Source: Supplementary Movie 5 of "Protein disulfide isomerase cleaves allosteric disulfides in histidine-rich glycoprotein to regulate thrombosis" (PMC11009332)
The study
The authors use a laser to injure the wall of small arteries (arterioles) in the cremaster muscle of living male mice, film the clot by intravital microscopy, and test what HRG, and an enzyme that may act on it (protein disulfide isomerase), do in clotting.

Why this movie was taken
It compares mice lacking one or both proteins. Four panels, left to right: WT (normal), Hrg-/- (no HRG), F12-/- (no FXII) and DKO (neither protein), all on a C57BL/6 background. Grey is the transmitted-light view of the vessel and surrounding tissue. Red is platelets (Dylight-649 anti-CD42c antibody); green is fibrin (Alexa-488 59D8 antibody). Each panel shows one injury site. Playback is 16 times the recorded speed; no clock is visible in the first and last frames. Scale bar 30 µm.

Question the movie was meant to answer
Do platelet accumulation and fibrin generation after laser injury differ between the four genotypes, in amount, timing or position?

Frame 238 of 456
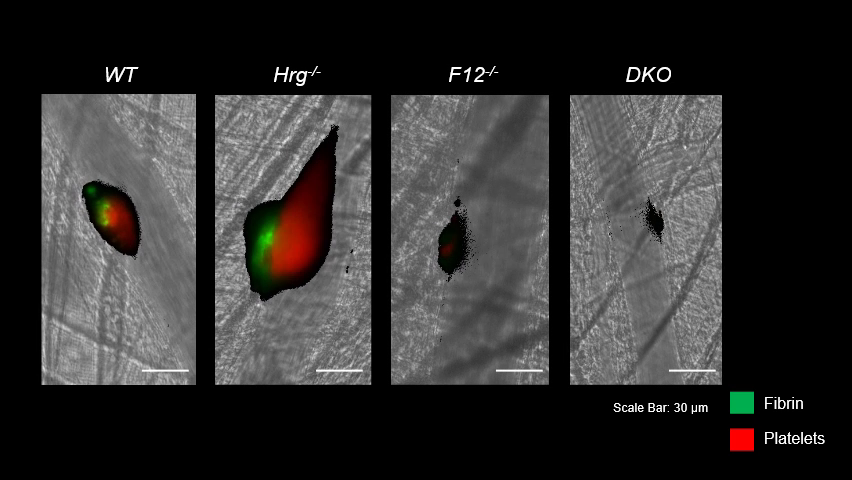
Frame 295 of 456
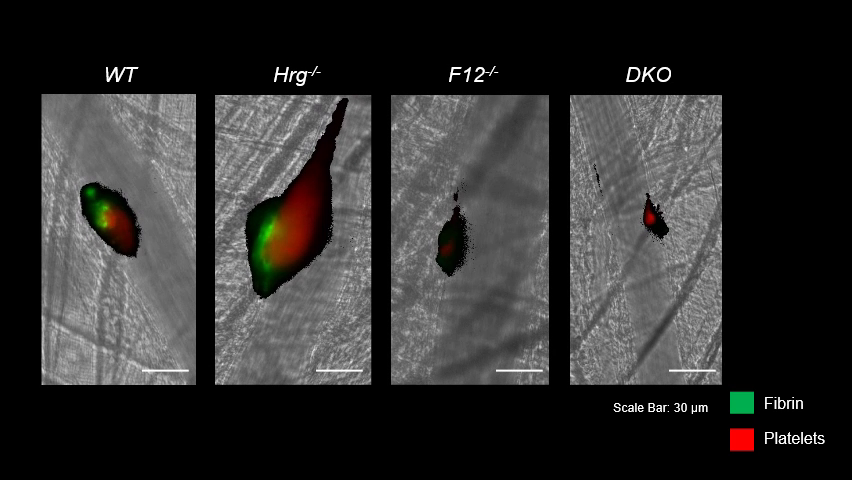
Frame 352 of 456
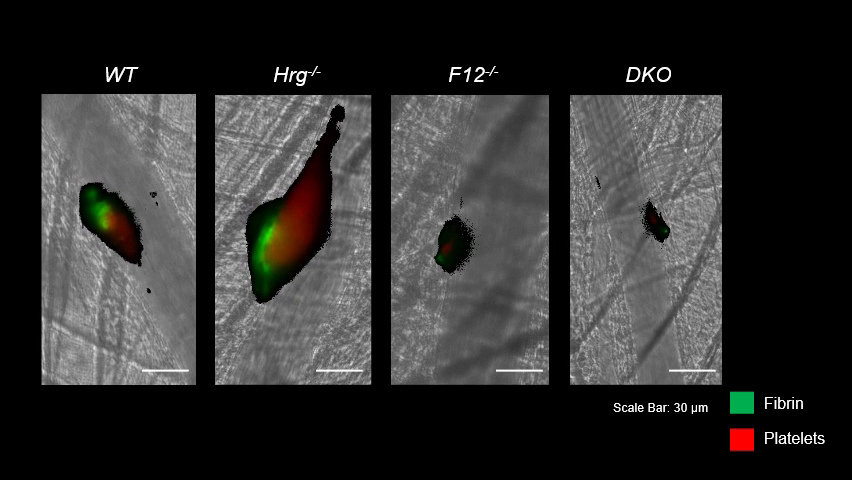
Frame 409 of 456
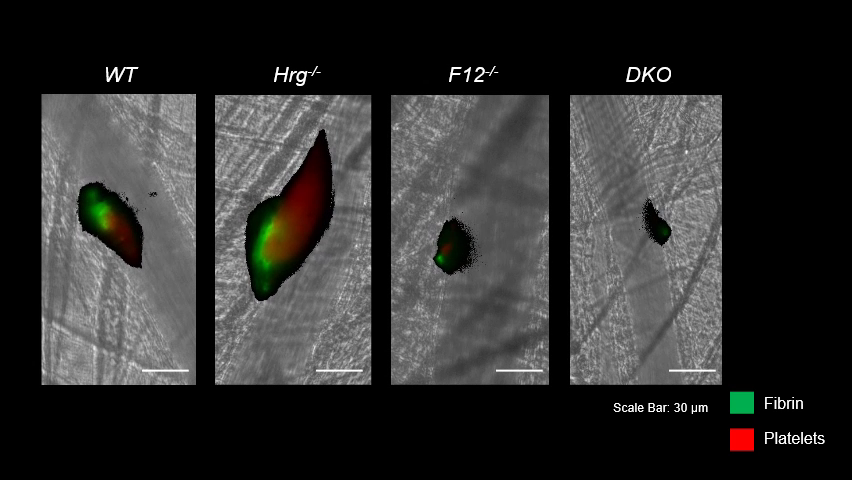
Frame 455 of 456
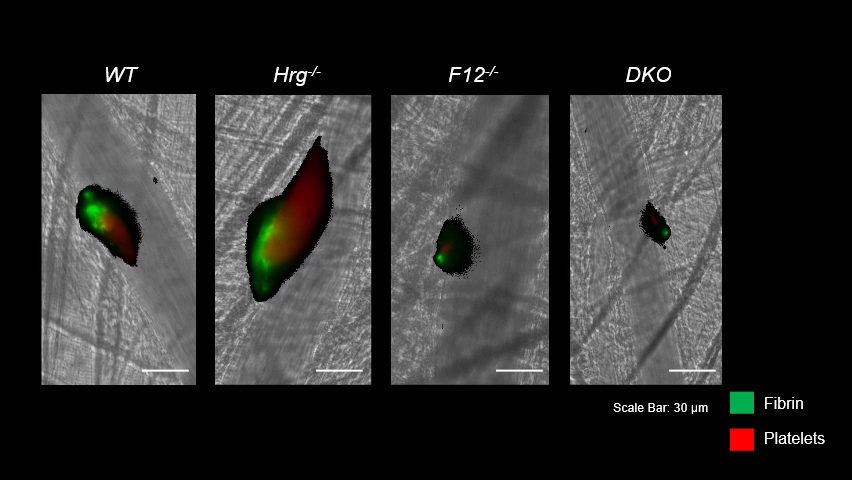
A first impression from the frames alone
Late focal fibrin without FXII forms beside the platelet core rather than on it. Long after the F12-/- platelet peak (frame 52), a compact fibrin spot appears at the wall edge and brightens to the end, while the small platelet core does not grow and sits next to it rather than under it. DKO does the same with almost no platelets. The F12-/- spot lies close to where its first platelet focus appeared at frame 26, so it probably marks the original wall injury. Such a long delay followed by a rise suggests either slow tissue factor-driven thrombin accumulation or a local change that shelters the site from flow. This separates fibrin formation in time and place from the platelet surface.

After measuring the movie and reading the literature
Late wall fibrin beside platelets is expected
Late fibrin spots did form beside the platelets in one mouse without factor XII and one without factor XII and HRG, but fibrin and platelets were separated in all six clots measured, including a normal one, and the delay did not recur in two more clots from mice without factor XII.

What is missing comes first: these movies hold no tissue factor, thrombin or phosphatidylserine probe, no flow measurement and no matched injuries. The cause of the late fibrin is untested.

What is seen is real. In one F12-/- clot, platelets peak near frame 52 and shrink to a small stable core. Green at the wall creeps up, then accelerates from about frame 305 in a spot 5-6 µm wide, 7 µm from that core. It is not clipped and has no matching brightness step.

Two details need correcting. In F12-/-, the first platelet focus became the surviving platelet core and lies 6 µm from the fibrin spot. In the double knockout, platelets are not absent: one clot grew and vanished at frame 74 without fibrin, and a second peaked near frame 302 as fibrin began 11 µm away. Platelets and fibrin there are apart in place, not clearly in time. A faint early focus does lie near the DKO spot, which favours the first reader.

Separation is not special to lacking factor XII. Late fibrin and platelet centres were 5-21 µm apart in 6 of 6 clots from two movies, including one WT and one Hrg-/-. The F12-/- separation was only 1.5 µm before the spot appeared. I first read fibrin as lying upstream. That held in 6 of 6 by one trail estimate, weakly in Hrg-/-, and in 5 of 6 by another, with DKO reversed. I withdraw it as a general layout.

The delay is not the F12-/- rule: 1 of 3 F12-/- clots, one of them HRG-depleted, showed it. The two in Movie 4 reached 10% of final fibrin 30 and 109 frames after platelets, against 277 here. Different injury strength could explain this but was not measured. Both late onsets fall near frame 300 and the WT spot pixel also rises then, which I cannot explain beyond coincidence.

The simplest account is fibrin growing on the injured wall and becoming visible late when thrombin is scarce. In the same model, PMC10231993 found phosphatidylserine and fibrin on the vessel wall, also with platelets blocked; PMC6899896 states that fibrin forms without appreciable platelets. The source paper says blocking platelets leaves fibrin largely unaffected. Its Fig. 7h shows a slow late DKO rise, Fig. 8f-g a slow fibrin rise with flat platelets, and Fig. 7f ends before the spots. What remains new is the late spot itself, in two clots, not found described in nine searches.

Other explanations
1. DKO fibrin triggered by the second platelet episode, or both by one wall event or laser pulse, 35% (not exclusive). For: onset within about 10 frames of the platelet peak. Against: first burst left no fibrin; F12-/- had no new burst before its rise. No laser record.
2. Shelter from flow, 15%. For: spot at the wall edge. Against: nothing decisive; the flow side is unresolved in DKO.
3. Focus, movement or antibody trapping, 10%. For: F12-/- jitter; no control antibody for 59D8 in this movie. Against: sharpness unchanged from mid to late; steep rise is focal.
4. Processing step near frame 300, 5%. For: both onsets near 300, and the WT spot pixel rises from 260 to 299. Against: no background step; WT and Hrg-/- whole-clot green smooth.
5. A contact pathway independent of FXII, below 5%; untestable here.

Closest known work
Nearest: PMC10231993 (passages opened): same laser model; phosphatidylserine on the vessel wall, not in the platelet aggregate, rising gradually to about 180 s; wall fibrin with eptifibatide. Left as new: a 5-6 µm spot that accelerates late, in one F12-/- and one DKO clot.
PMC6899896 (passages opened): states that fibrin here can form without appreciable platelets, as in Par4-/- mice. No FXII deletion.
PMC11009332 (source, opened): DKO late rise as a median curve, no position.
PMC2861630 (passages opened): focal FXa spots, widespread fibrin(ogen), in venous thrombi.
PMC5321760 (passages opened): vitronectin on the wall without platelets.
PMC4617895 (passages opened): review, platelet-surface model.
Vandendries 2007, Ivanciu 2014, Atkinson 2010: seen only as references, not read.

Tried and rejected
DKO 'almost no platelets': rejected. F12-/- spot on the first platelet focus: rejected, 9.4 px away; in DKO a faint first focus is near the spot. Delay as a rule of lacking FXII: not supported, 1 of 3 F12-/- clots. General 'fibrin upstream' layout: withdrawn, 6 of 6 by one estimate and 5 of 6 by another, flow unmeasured. Fixed channel shift: rejected, offsets differ in direction. Saturation and background step: not seen. Automatic vessel axis from grey texture: did not follow the vessel in several panels, not used. Clock of about 0.5 s per frame is inferred from Fig. 7h.

